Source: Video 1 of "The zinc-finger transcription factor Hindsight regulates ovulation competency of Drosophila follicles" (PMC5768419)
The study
The authors deplete the transcription factor Hindsight (Hnt) by RNAi in the follicle cells of mature (stage-14) Drosophila egg chambers, each an oocyte surrounded by a layer of somatic follicle cells, and test what this does to ovulation, calcium and follicle rupture in isolated follicles.

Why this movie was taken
It is the control (FC2 > GCaMP5G, no hnt RNAi) for a set comparing control and hnt RNAi follicles given ionomycin, a calcium ionophore, or octopamine. Here the stimulus is ionomycin. FC2 (47A04-Gal4), a late stage-14 follicle-cell driver, expresses the calcium sensor GCaMP5G (grey, brighter when calcium rises). Single panel with several isolated follicles in an imaging chamber, Zeiss Axio Zoom microscope. The methods say ionomycin was added after frame five, to 5 µM. Printed clock runs 00:00 to 37:20, apparently min:s; the methods give 0.2 frames per second, which does not match the clock and frame count exactly. No scale bar.

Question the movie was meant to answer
Does the calcium signal in control follicle cells change after ionomycin, and if so when and where?

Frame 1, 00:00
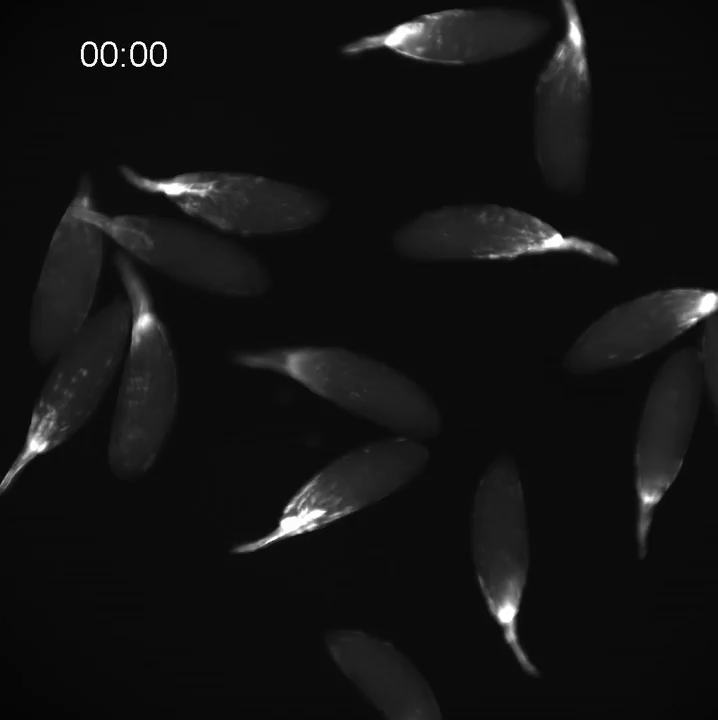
Each follicle here is a mature egg chamber: one large oocyte inside its eggshell, wrapped in a thin layer of somatic follicle cells. The narrow stalk is the dorsal appendages with their follicle-cell covering and marks the anterior; the rounded end is posterior. From other work, octopamine released by ovarian nerves acts on the receptor Oamb in mature follicle cells, and the resulting calcium rise activates Mmp2 in posterior follicle cells. The layer then breaks at the posterior end, and the oocyte leaves its follicle cells behind. Ionomycin bypasses the receptor by carrying calcium across membranes, so this control tests whether follicle cells with normal Hnt respond to calcium entry itself, and where.

Now the follicles are at baseline, before ionomycin, and none has visibly shed its layer. GCaMP5G is dim over most of the main body and posterior, but strong in many follicles at the appendage base, where streaks and patches suggest individual cells or small groups differ. Neighbouring follicles also differ, some being almost uniformly dim. The anterior cells may hold more calcium, perhaps from handling during isolation, but GCaMP5G is a single-intensity sensor, so stronger driver expression or thicker, folded tissue could also explain it. Change within each follicle will therefore be the better measure.

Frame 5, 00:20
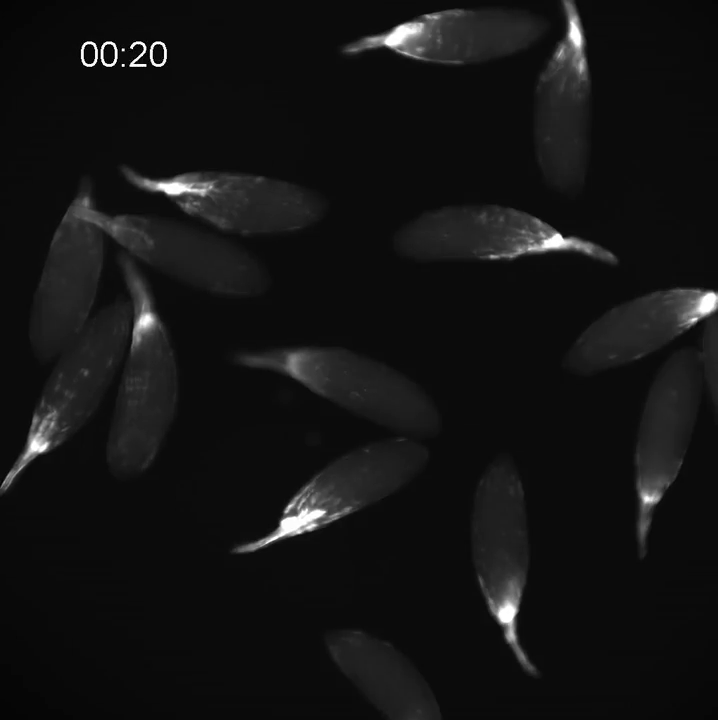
The follicle cells hold a steady baseline, with no calcium wave, flash or spread visible in any follicle. The same cells at the appendage base stay bright, the scattered bright cells on the main body keep their pattern, and the posterior caps stay dim; the slight shifting of some follicles in the cluster is drift. So the anterior signal is not a brief transient. Either those cells hold calcium persistently high, or they carry more sensor or form thicker tissue; 20 seconds cannot separate these, and a slow decline after isolation would also be missed.

At five seconds per frame this is the fifth frame, so by the methods ionomycin goes in next and this is the last untreated view. The quiet main body and posterior now give a stable reference. A sustained rise there, well above this baseline and shared across follicles, would be hard to attribute to spontaneous activity.

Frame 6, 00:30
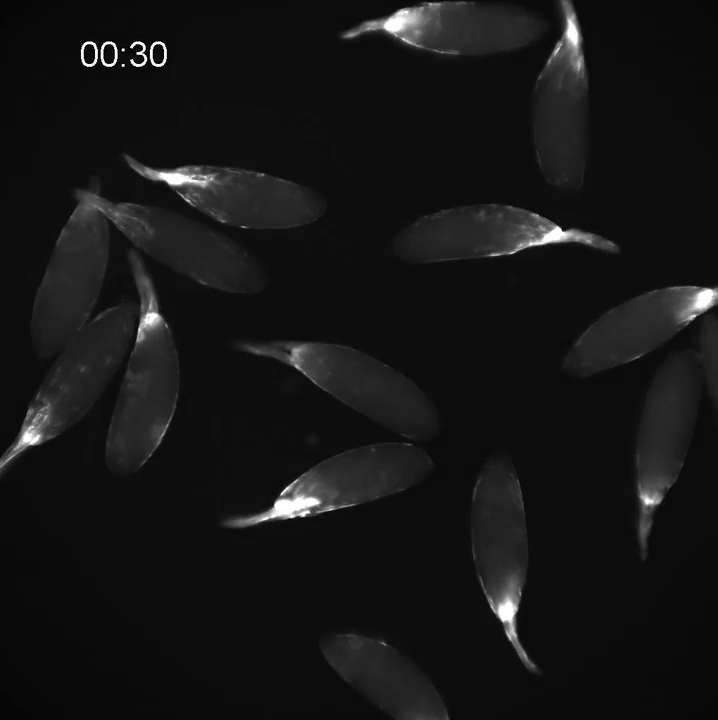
The follicle cells show no clear calcium rise yet, although ionomycin has probably just reached the chamber. All the follicles shift together and some appear to roll, as one near the centre now shows a dark gap in its appendage covering. This fits fluid being added after frame five. GCaMP5G now traces thin bright rims along many main bodies, while the streaks of surface cells at the appendage base have blurred. The likeliest reason is that focus now falls near the follicle's midline, where the cell layer is seen edge-on, so the rims are weak evidence for calcium entry. Across their broad faces, the main body and posterior cells stay close to baseline.

A lag is plausible: ionomycin must mix, enter membranes and carry in calcium faster than the cells' pumps remove it. A small early rise at the rims cannot be excluded. Every follicle layer still looks intact, with no oocyte emerging.

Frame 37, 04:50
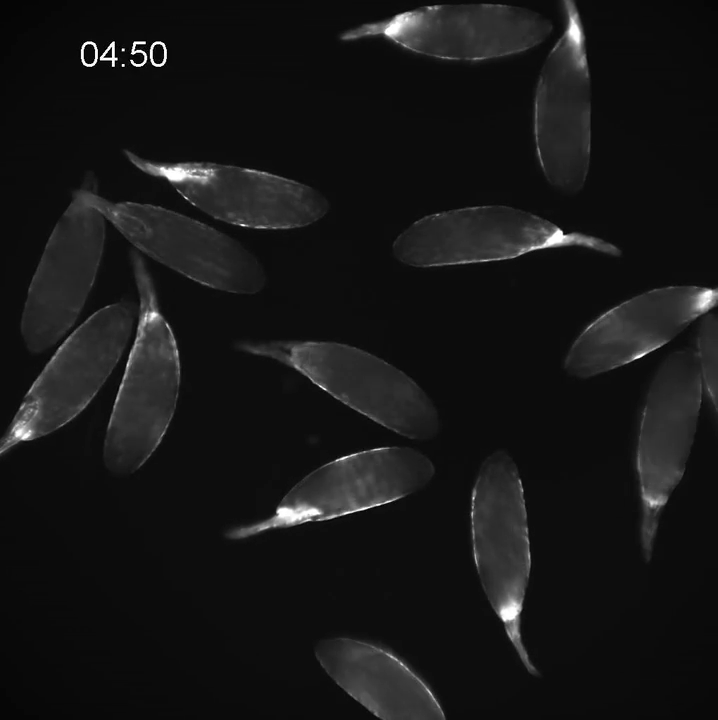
The follicle cells of the main body have begun to respond, and most layers pulse nearly in step. GCaMP5G starts to rise between about 00:45 and 01:20 in most follicles, peaks by about 02:10 and is near baseline again by 03:35. A second rise is under way by 04:05 to 04:45, strongly at 04:50 in the follicle with banded brightness. Pulse size differs greatly, roughly doubling some bodies and barely touching the leftmost follicle, so a lamp or focus change cannot explain it.

In several layers the first pulse starts posteriorly and reaches the anterior 20 to 45 seconds later, about 4 to 7 µm/s if a follicle is half a millimetre long. That suits relay between cells; follicle cells do have innexin gap junctions (PMC2631599). Separate follicles share none, so their near-synchrony suggests a common cue in the bath, probably ionomycin mixing in, while pumps clear each pulse.

Meanwhile the bright patches beside some appendage bases dim, most clearly in the banded follicle, suggesting that part of their resting signal was calcium. The posterior caps mostly remain weak, and every layer looks intact.

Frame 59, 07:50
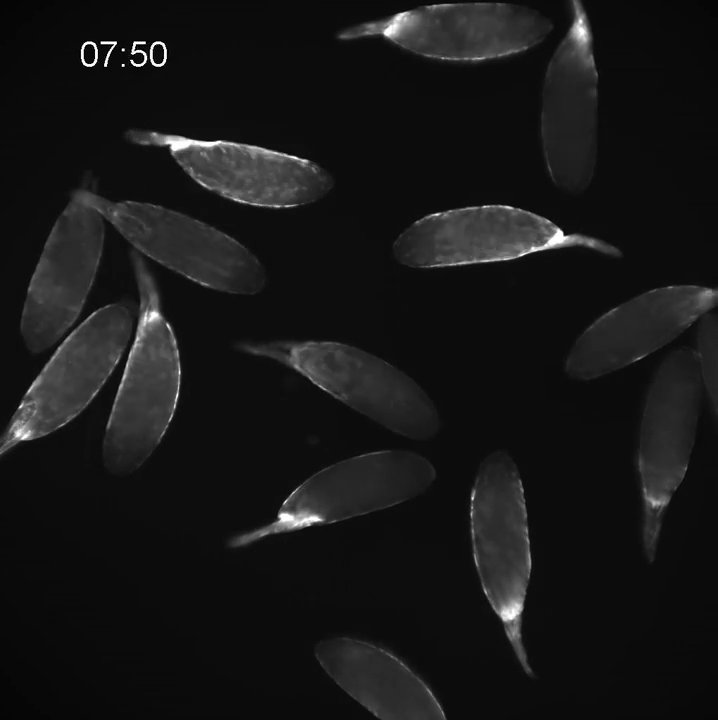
The follicle cells finish their second shared pulse and then begin a third rise. In most layers GCaMP5G peaks between about 04:50 and 05:30 and falls back toward baseline by about 07:00. In the tilted follicle near the right edge this pulse travels visibly, starting at the posterior end by about 04:15 and reaching the anterior by about 05:45, near 4 µm/s if the follicle is half a millimetre long. That slow, directional spread suits calcium relayed from cell to cell. The recovery shows that pumps can still clear the load.

From about 07:20 the upper-left layer, the right-of-centre layer, which had stayed partly raised, and the left cluster climb again, including its dimmest follicle. The upper-left follicle also rolls between 07:25 and 07:50, which exaggerates its jump. The banded and right-edge layers are still near baseline at 07:50, while the upper central follicle shows its first bright patches, mainly in its anterior half.

Most layers therefore share the timing but differ in size and delay, probably because thresholds differ while the bath cue is common. Posterior caps remain comparatively weak, and no layer has visibly ruptured.

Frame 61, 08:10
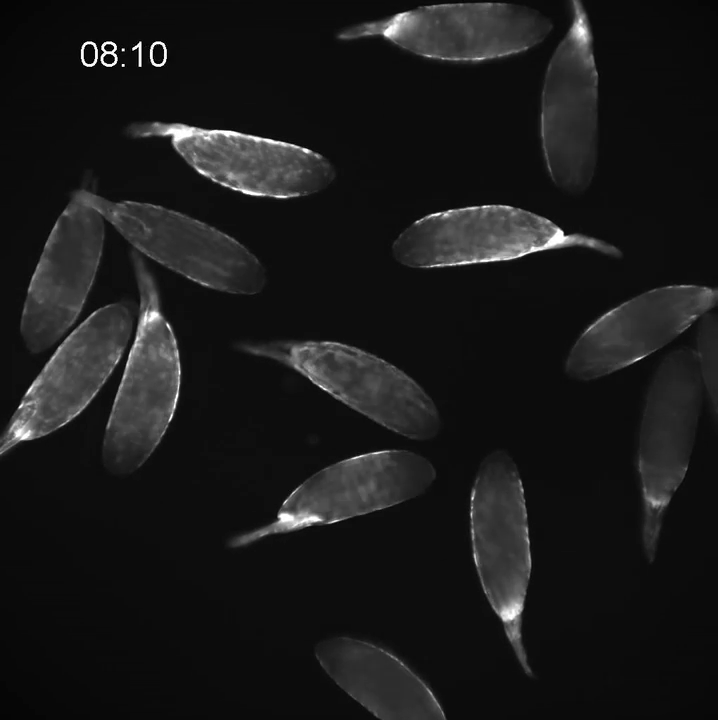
The follicle cells of the central follicles now take up the third calcium rise, and much faster than before. In the upper central follicle the anterior patches seen at 07:50 are the brightest part, but the whole layer climbs together: between 07:50 and 08:10 each stretch passes half of its rise within about 5 seconds of the others. The posterior end only looks later because its signal is weaker. The earlier pulse took tens of seconds to cross the same layer, so cells may now be filling by direct ionomycin entry everywhere at once; a very fast relay would be hidden by the 10 seconds between frames.

The banded follicle just below it, dim at 07:50, more than doubles over its mid-body by 08:10, starting near the middle and reaching the anterior about 10 seconds later. Its cells can therefore respond again after recovering from two pulses. Several layers in the left cluster rise in the same 20 seconds, and the upper-left layer brightens only slightly further. The right-edge follicle still waits. The posterior tips remain comparatively weak, and none has visibly ruptured.

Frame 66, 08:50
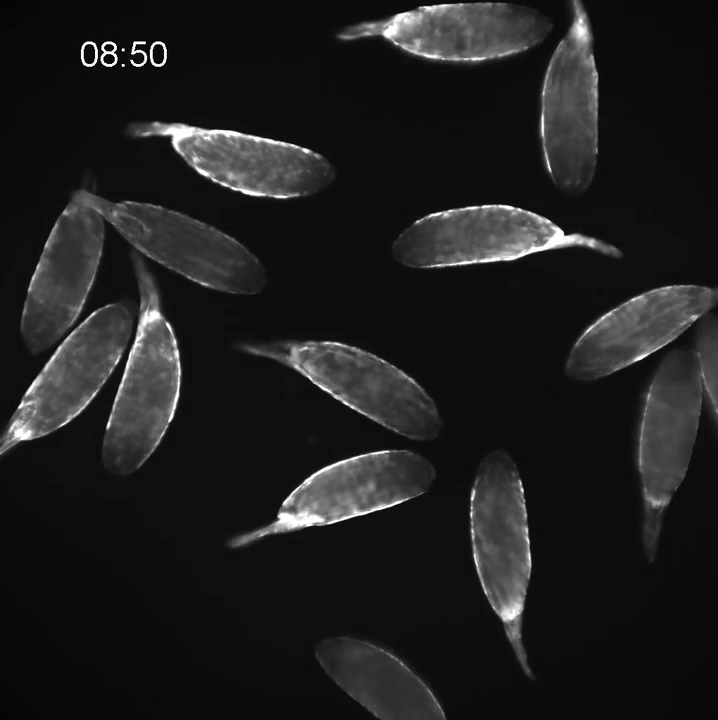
The follicle cells of the remaining quiet follicles join the calcium response within this minute, while those already active stay high. In the tilted follicle near the right edge GCaMP5G is already rising at 08:10, posterior and middle first, and covers most of the body by 08:25, the anterior following by about 08:40. The upper-right follicle more than doubles between 08:00 and 08:25, along its whole length together, and the top and lower vertical layers also brighten. The right-edge follicle below the tilted one comes later, from about 08:25 to 08:50. The left cluster, which rose earlier, climbs only slightly, which argues against a lamp change.

Separate follicles share no gap junctions, yet almost all have risen within about 90 seconds. This probably reflects one bath-wide cue, with each layer reaching its own threshold as calcium entry gains on the pumps. The upper-left and central layers have not fallen back, so the response may be shifting from pulses toward a sustained rise, though 40 seconds is too short to be sure. Signal reaches nearer some posterior ends, but tips generally remain weaker and no layer has ruptured.

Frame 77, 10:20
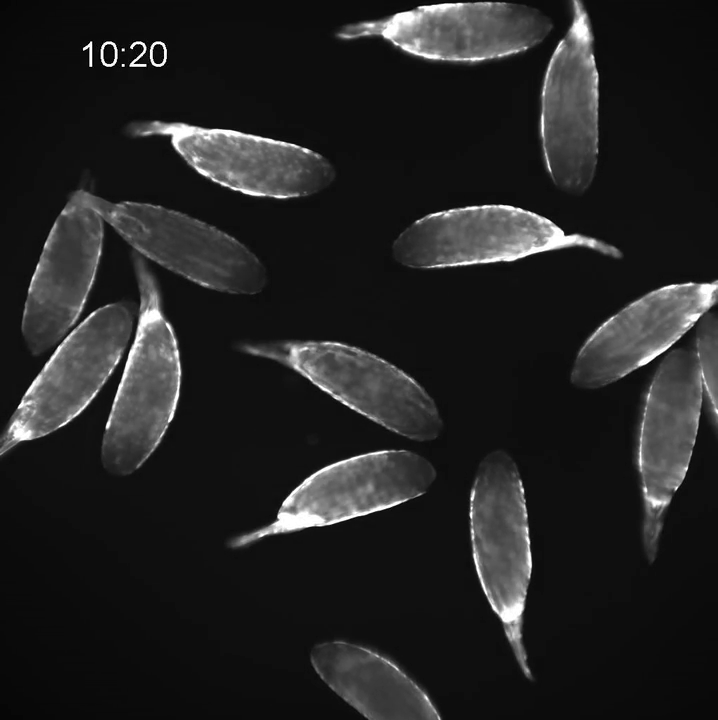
The follicle cells are now holding their calcium rise instead of pulsing: over these 90 seconds no active layer falls back, whereas both earlier pulses had faded within about two minutes. The upper-left, central and right-of-centre layers stay high and creep up slightly. The two late responders near the right edge keep climbing, the lower one over its body and rims, and the tilted one mainly along its rim and toward the anterior, though it has shifted by 10:20, which may exaggerate that last gain. The follicle cut off at the bottom now joins, with a bright zone spreading along it from about 09:00.

This supports the earlier suggestion of a sustained phase. Probably calcium entry through ionomycin now matches or exceeds what the pumps can remove, with any store release a smaller part.

Even the dimmest follicle in the left cluster has about doubled over its mid-body since ionomycin; it looks unresponsive only beside brighter neighbours, perhaps because it carries less sensor. Posterior tips generally remain weaker than main bodies, and no layer has visibly opened: raised calcium has not yet been followed by rupture.

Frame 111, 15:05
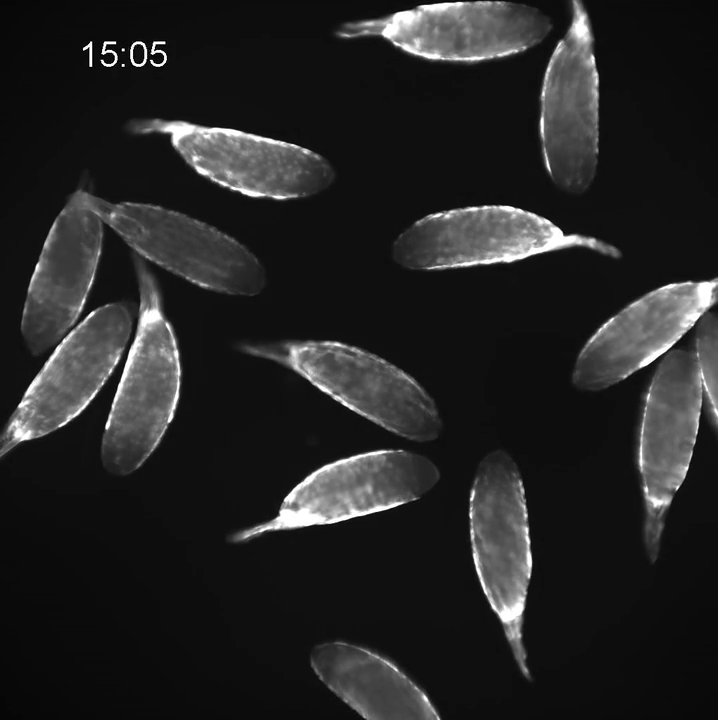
The follicle cells hold the sustained calcium state for nearly five more minutes, with no new pulse. GCaMP5G keeps creeping up and levels off at about 13:00 to 15:00 in nearly every layer, at two to three and a half times its pre-response level over main bodies. The dimmest follicle in the left cluster follows the same course at a lower level. The upper-left layer becomes somewhat more speckled, suggesting that cells or small groups settle at different levels, though slight movement could contribute.

This strengthens the case for a plateau: calcium entry is probably balanced by pumping, or the brightest cells are near the sensor's limit and would hide further rises. The retained signal also argues against widespread cell lysis, which should release the sensor.

Posterior caps are still weaker than main bodies. In the lower central, banded follicle the egg's posterior tip edges outward by nearly 10 µm between about 13:40 and 15:05, taking an egg as half a millimetre long, while the layer behind it stays in place. That could be the first sliding of the egg through an opening at the posterior end, but so small a shift cannot prove it.

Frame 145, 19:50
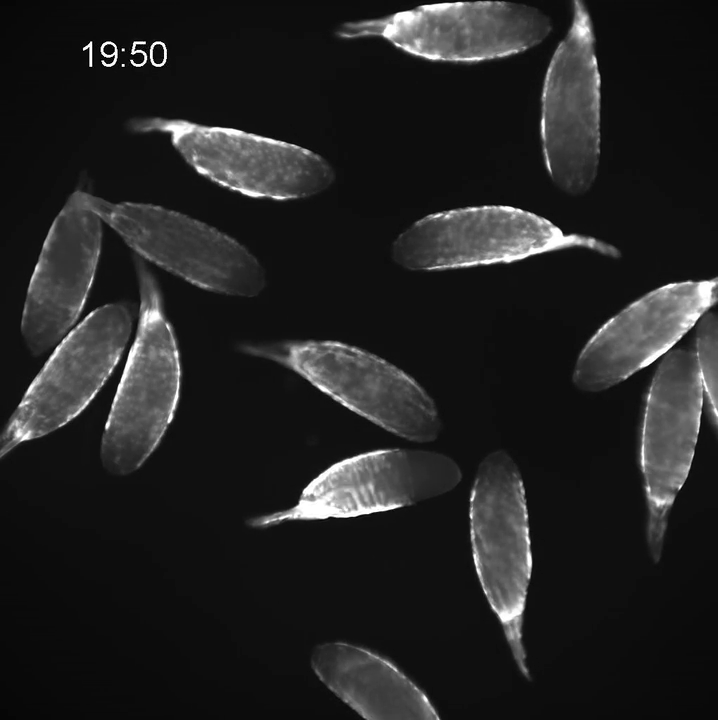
The follicle cells of the lower central follicle, the brightest, have very probably ruptured at the posterior end, and the egg is sliding out. The smooth, dim cap lengthens gradually, then faster from about 18:15. By 19:50 the egg has advanced by about 15% of its length without stretching. The layer's posterior edge stays nearly still, and from about 15:30 the appendages follow in the posterior direction, so the egg moves through a stationary opening; drift would carry layer and egg together. The GCaMP5G-positive layer is squeezed between that edge and the advancing anterior end, and gathers into transverse folds.

From other work, calcium-activated Mmp2 breaks the posterior layer, and rupture begins very slowly before speeding up (PMC4608792), as here. Contraction of the follicle cells probably supplies the push, but this movie shows neither protease activity nor force. The layer brightens as it shortens, which packing alone could produce.

The other layers stay raised without visible opening, although their GCaMP5G slips by roughly a tenth, so raised calcium leads to rupture at different times, if at all.

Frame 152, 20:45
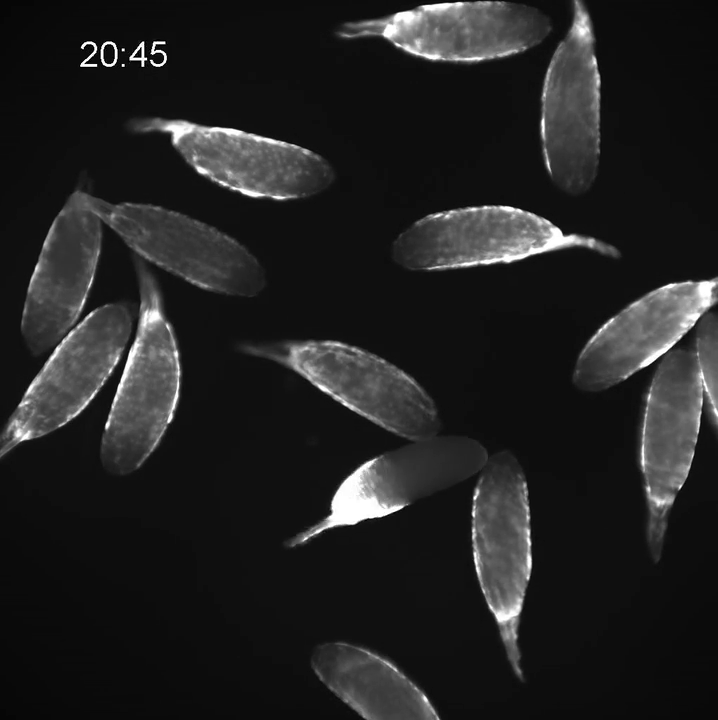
The follicle cells of the ruptured central follicle are now stripping off quickly, which makes the earlier "very probable" rupture secure. The layer covered about two-thirds of the egg at 19:50 and covers less than half at 20:45, with most of the retreat after about 20:20. The egg keeps its length while its bare posterior and its appendages advance together and the layer's free edge stays nearly in place, so the egg is sliding out rather than stretching. Its tip reaches the follicle beside it, which shifts slightly, and the egg tilts.

As the layer gathers over the anterior, its folds merge into one intensely bright mass. Packing the same sensor-filled cells into thicker tissue probably explains much of this, though calcium may also rise further. The acceleration suggests that contraction, probably actomyosin-driven, meets less resistance as the opening passes the egg's widest part.

The other layers stay raised and closed, so the delay to rupture is set within each follicle.

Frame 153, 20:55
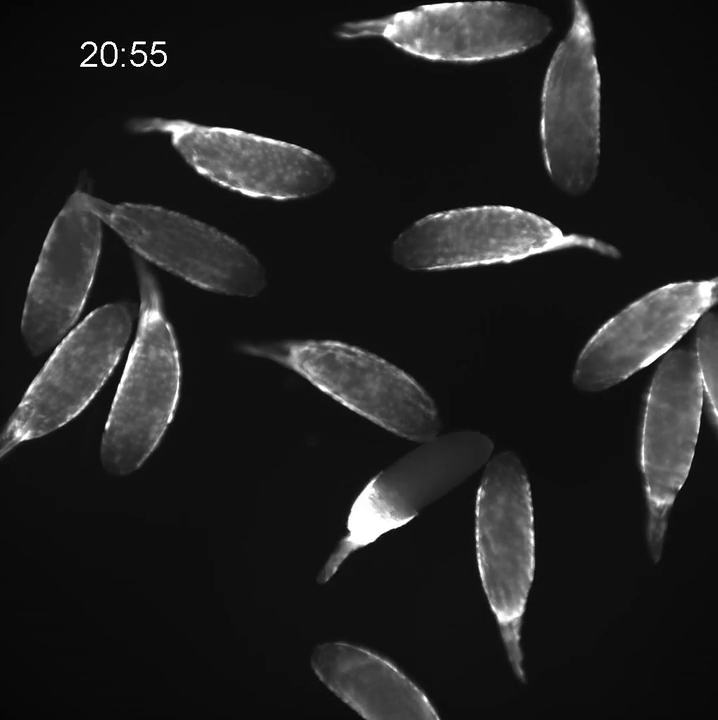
The follicle cells of the ruptured follicle keep squeezing the egg out. Over these 10 seconds the layer shrinks from a little over two-fifths of the egg's length to slightly under. The egg stays about the same length, and its bare tip advances between the two neighbouring follicles. The whole egg pivots as its anterior end swings round, and the follicle beside it is nudged sideways. This suggests that the contracting layer is pushing the egg against an obstacle, and the pivot is probably the result. The force is inferred from movement, and actomyosin remains a guess.

The gathered layer stays intensely bright right to the appendage base, so these cells still retain sensor, arguing against lysis. The appendages now look broader and dimmer. Their covering may be drawing away, but the turn also exposes a different face of them.

All other layers hold their calcium plateau and stay closed, including the two being touched, so contact alone triggers no visible calcium response here.

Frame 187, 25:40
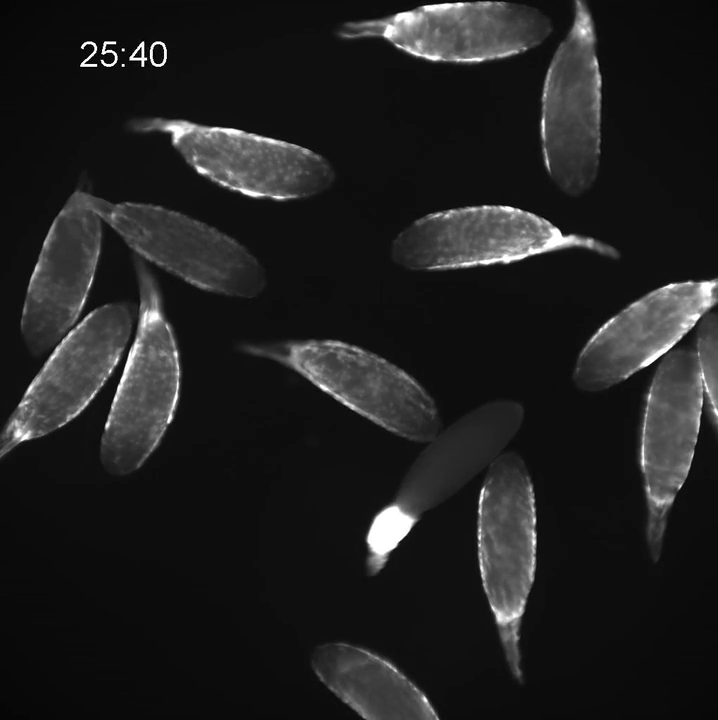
The follicle cells of the ruptured follicle have now all but finished expelling the egg. Their layer shrinks quickly to a short cap by 21:45, then creeps on to a compact plug that changes little after about 24:05. The egg's posterior tip passes between its neighbours, and nearly the whole body is bare. Tip-to-appendage length stays about constant while the exposed appendages shorten, so the plug is sliding off the egg's anterior end and along the appendages rather than the appendages being lost.

The slowdown probably reflects cells nearing the limit of their contraction, and narrow appendages giving them little surface to push against. In the ovary, such leftover follicle cells remain behind after ovulation. The plug's intense GCaMP5G argues against lysis, but packing and apparent saturation prevent any reading of calcium changes.

Every other layer stays raised, with weaker posterior tips, and none has visibly opened. Their GCaMP5G has slipped by about 10 to 25% since about 14:00, through partial calcium recovery or sensor bleaching. Only one visible follicle has ruptured, so sustained calcium alone does not guarantee a prompt rupture.

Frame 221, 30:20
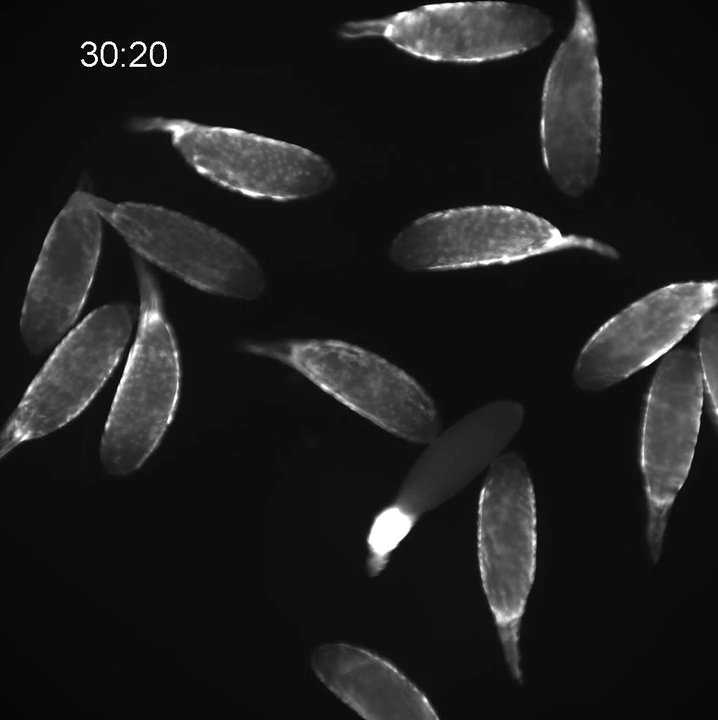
The follicle cells change very little over these nearly five minutes. In the ruptured follicle, their plug stays at the anterior end of the bare egg with part of the appendages still showing beyond it, so expulsion has effectively stalled. The cells have probably reached their contraction limit or lost grip on the narrow appendages. The plug remains intensely bright, so its cells still retain sensor.

The intact layers stay raised, now for about 20 minutes, without pulses, though GCaMP5G keeps slipping by a few percent. The bare egg's own faint glow stays nearly constant over the same time, so a fading lamp is unlikely; slow calcium recovery or bleaching of the sensor would fit. The upper-left layer looks slightly more finely speckled, perhaps because cells settle at different calcium levels, but a small focus change could do the same. Posterior tips remain weaker and no other layer has visibly opened.

A long calcium rise is therefore not enough for rupture in most of these follicles within this time. Many may simply be slow: in other work more than 90% of control follicles ruptured, but over three hours of ionomycin (PMC6065002). They could also differ in available Mmp2 or maturity, neither of which is visible here.

